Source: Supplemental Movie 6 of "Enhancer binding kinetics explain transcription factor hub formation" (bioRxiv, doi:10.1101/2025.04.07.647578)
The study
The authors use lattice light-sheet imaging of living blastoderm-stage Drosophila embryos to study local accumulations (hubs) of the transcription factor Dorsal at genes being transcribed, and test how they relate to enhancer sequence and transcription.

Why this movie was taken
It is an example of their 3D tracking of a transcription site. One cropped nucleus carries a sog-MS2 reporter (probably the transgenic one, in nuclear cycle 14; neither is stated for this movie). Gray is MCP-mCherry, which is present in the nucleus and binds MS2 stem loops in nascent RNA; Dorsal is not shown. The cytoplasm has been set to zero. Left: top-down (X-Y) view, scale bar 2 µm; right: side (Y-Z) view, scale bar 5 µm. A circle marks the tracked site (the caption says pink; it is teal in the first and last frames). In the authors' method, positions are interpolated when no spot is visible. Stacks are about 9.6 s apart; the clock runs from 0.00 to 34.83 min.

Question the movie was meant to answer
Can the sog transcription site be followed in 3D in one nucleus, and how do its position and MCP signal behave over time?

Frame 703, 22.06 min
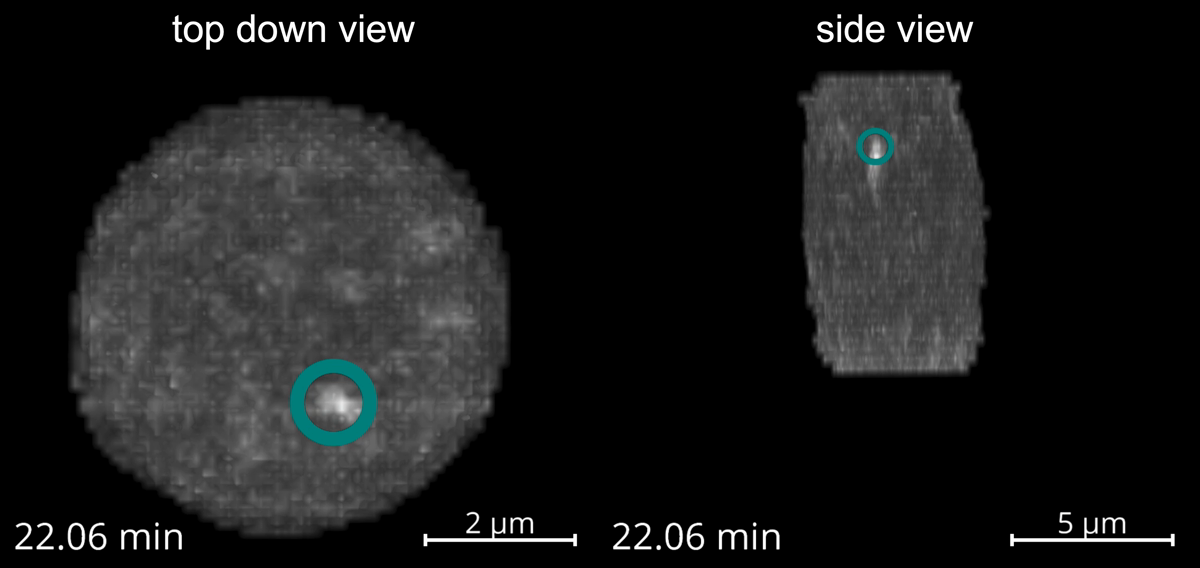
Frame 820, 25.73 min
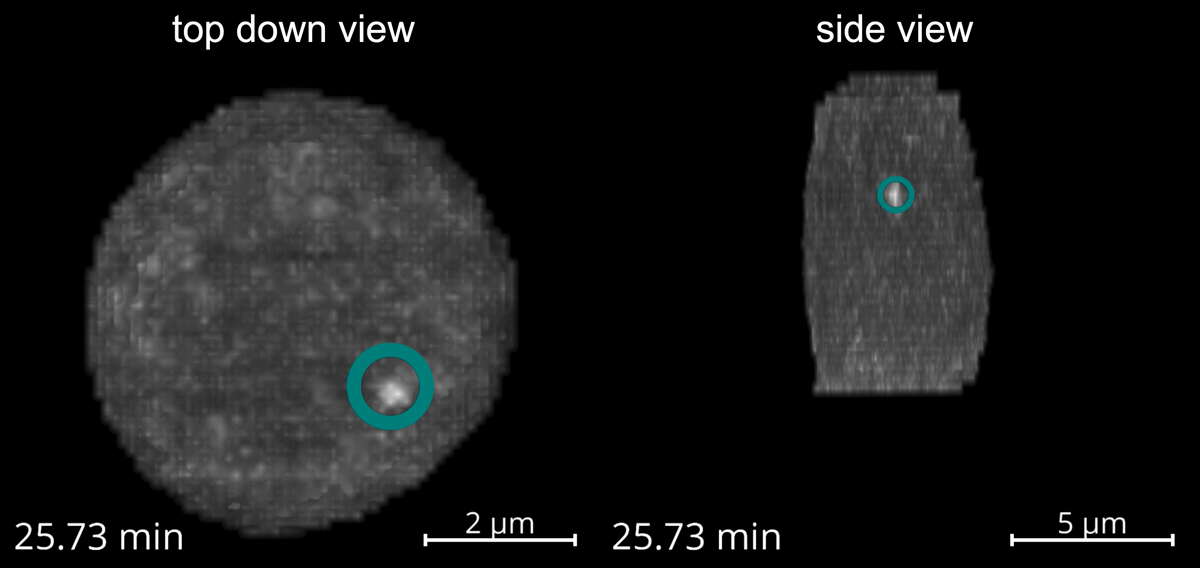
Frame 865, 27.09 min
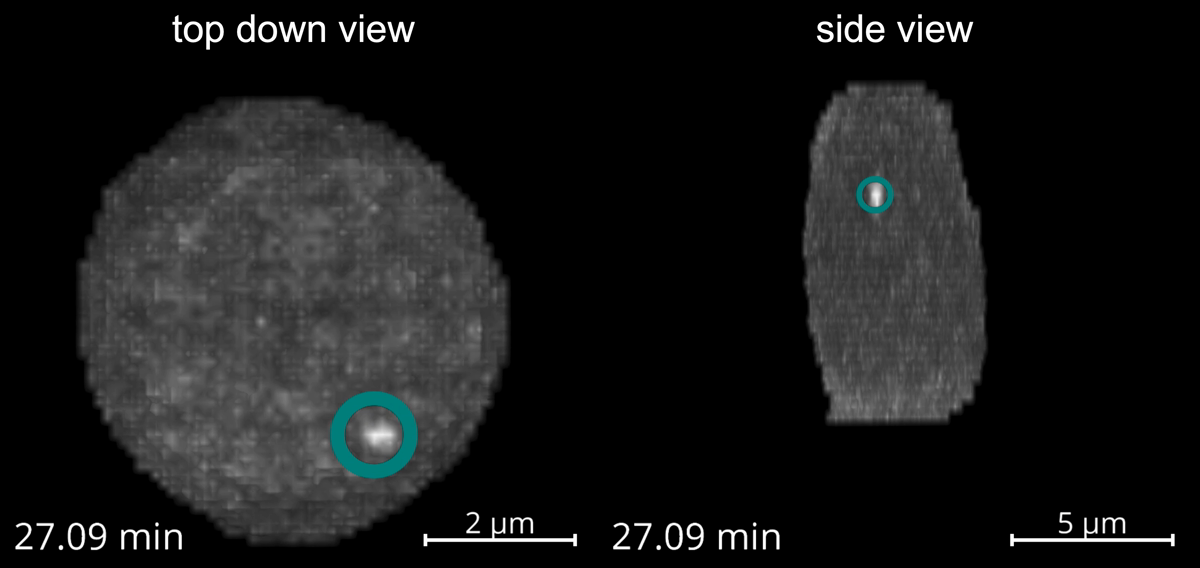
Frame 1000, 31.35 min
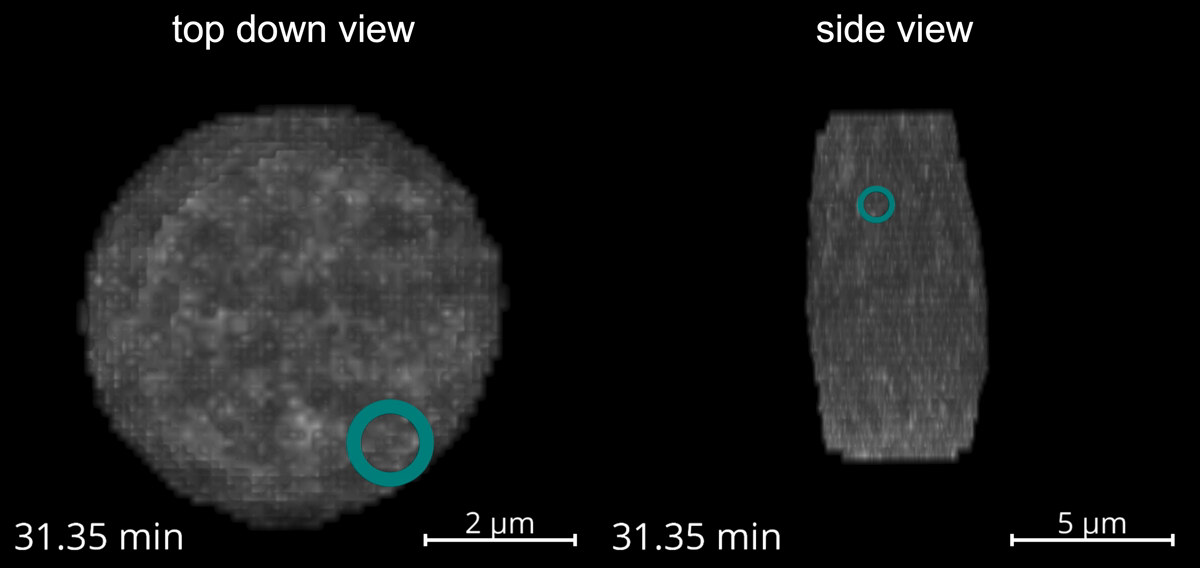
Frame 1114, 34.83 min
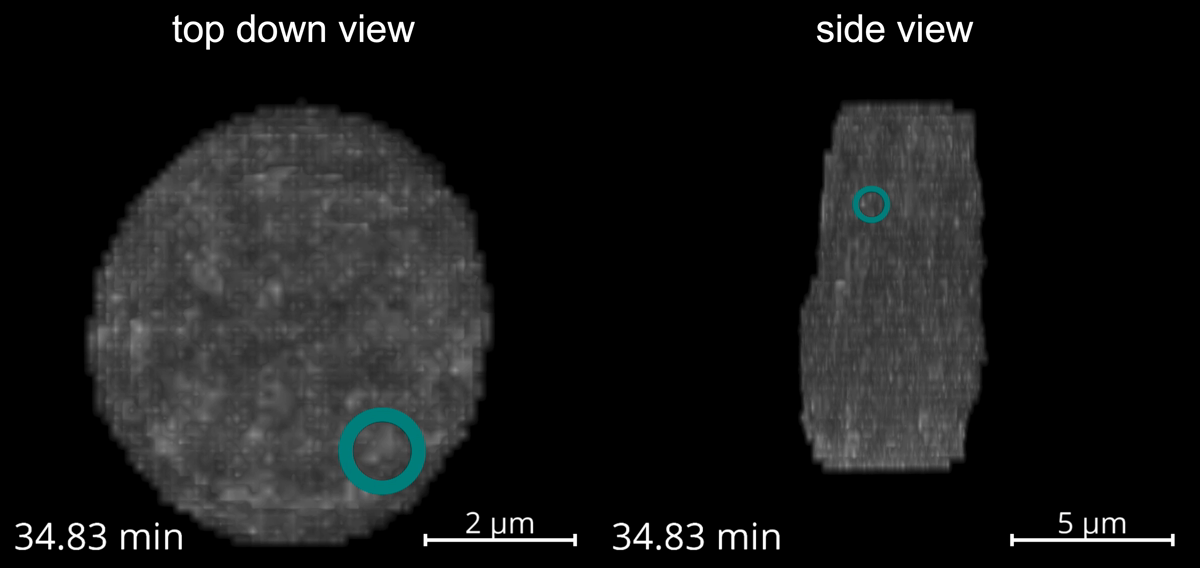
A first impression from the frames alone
Faint MCP streak recurs above the empty circle: possible residual firing that the track misses. Seen: the circle is near background from 27.86 min, but a faint elongated patch appears directly above it at about 28.83-29.80 min and again near 30.57-30.76 min, roughly 1 µm shallower and near the depth the locus held at 18-24 min. Each patch alone is no brighter than other uneven MCP. Inference: recurrence over one site could mean the reporter falls to a weak state, with the locus drifting upward while the position is interpolated. The apparent shut-off would then be partly a tracking loss, which would affect off-time and any Dorsal measurement made at that position.

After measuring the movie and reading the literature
Faint gene signal outside its tracking circle
In one fly-embryo nucleus, after the reporter gene's glow seems to switch off, a faint patch of the same signal persists for about two minutes roughly one micrometre above the tracking circle; it may be the gene still weakly active, or an unrelated bright structure.

The question is whether the sog reporter is really silent after its last visible burst, or whether the tracking circle is looking in the wrong place. The decisive tests, a DNA tag or the raw MCP stacks, cannot be run here, and one test I could run went against the locus reading.

The patch is real in this one nucleus. From 28.9 to 31.1 min a faint, vertically elongated MCP patch lies about 0.95 um above the empty circle and within 0.15 um of it laterally on average. It passes threshold in 10 of 12 stacks; none of 282 non-overlapping windows elsewhere exceeds 3 of 12, and none of 13,911 overlapping ones exceeds 6. At thresholds of 0.30-0.40 it is the longest off-circle run in the movie. At lower thresholds, with gaps allowed, another MCP structure lasts as long, and in averaged images the patch (0.26) is close to maxima elsewhere (0.20-0.28). It was picked by eye beforehand, so these are ranks rather than p-values.

Whether it is the gene is open. The circle is essentially held after 28 min, so a moving locus would leave it. But measured from the nuclear centroid, none of 12 patch positions falls within the range of 27 tracked positions, while measured from the apical edge the ranges overlap. Upward moves this large were rare during tracking. The top view reaches the 98th percentile or above in only 3 of 12 stacks, and frames without a clear patch sometimes do too. I put the locus at 0.5 and an unrelated MCP-rich structure at 0.38.

Nor is 'weak re-firing' shown. The interval before the patch is not cleanly dark (0.36 at frame 891). Five of 120 on-period stacks dim by over 40% and recover in the next stack, as expected of thin sections, so an out-of-plane spot could merely look faint.

For the paper the consequence is limited. The authors say the locus cannot be followed through long off-intervals and exclude metrics that need it, although Dorsal at the MS2 centre is plotted to 40 min. Figures 2, 3 and S2-S5 do not show the patch. The nearest paper opened reports TATA-mutant snail reporters weakly active by smFISH while MCP may be below threshold; sensitive candidate tracking already addresses low-signal spots. What is left as new is one example of a persistent patch about 1 um from a held track.

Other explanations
1. Unrelated MCP-rich structure over the track: 0.38. For: centroid depth outside the tracked range (0 of 12); another structure links as long at thresholds 0.22-0.25 with gaps; a brighter patch at frame 947. Against: 0 of 282 controls match; laterally centred within 0.15 um on average.
2. Noise plus selection by eye: 0.07. For: chosen after viewing, one nucleus, average only 0.26 versus 0.20-0.28 elsewhere. Against: run lengths at 0.30-0.40, and controls.
3. Released transcripts or a separated sister chromatid: 0.05. Untested here.
4. Bleaching, or blur from the tracked spot: rejected for this window. Median brightness stays 66-68 and the circle holds no bright source at the time.

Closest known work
PMC8302612 (opened at passages), nearest: for a TATA-mutant snail reporter, MCP-GFP may be too low to pass the threshold consistently, while smFISH indicated most nuclei at least weakly active. Same: weak activity scored as off. Differs: population-level and about threshold, not a displaced spot.
PMC10153294 (opened at passages): sensitive detection gives several candidates per nucleus, resolved by modified Viterbi tracking. Same problem, with a remedy; no example of a held circle missing a spot.
PMC6307861 (opened): the keyword search returned only references; not informative. PMC9017127 and PMC11109969 (search abstracts only): DNA tags that could settle it.
Left as new: only this single example of a persistent patch about 1 um from a held track.

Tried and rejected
- First window measurement returned no values at the track because the ring was treated as outside the nucleus; fixed in a check, whose final summary table crashed and is not used.
- Background-profile tests of panel geometry: no correlation or undefined; uninformative. A spot-based test with a visible positive control worked in part: the views match in time (rho 0.91), side horizontal is reversed Y (rho -0.54), and top brightness falls with depth offset (rho -0.34), consistent with but not proof of thin sections.
- A clean one-minute dark gap before the patch: withdrawn (0.36 at frame 891; run starts at 911 at a low threshold).
- The circle's jump at 941 as a detection of the patch: rejected, since nucleus outline and centroid shifted too. Top-view confirmation at 939/945: downgraded, since only one of the two coincides with that jump.
- Late Dorsal at this locus: not shown for this nucleus; S5/S8 nuclei not matched.

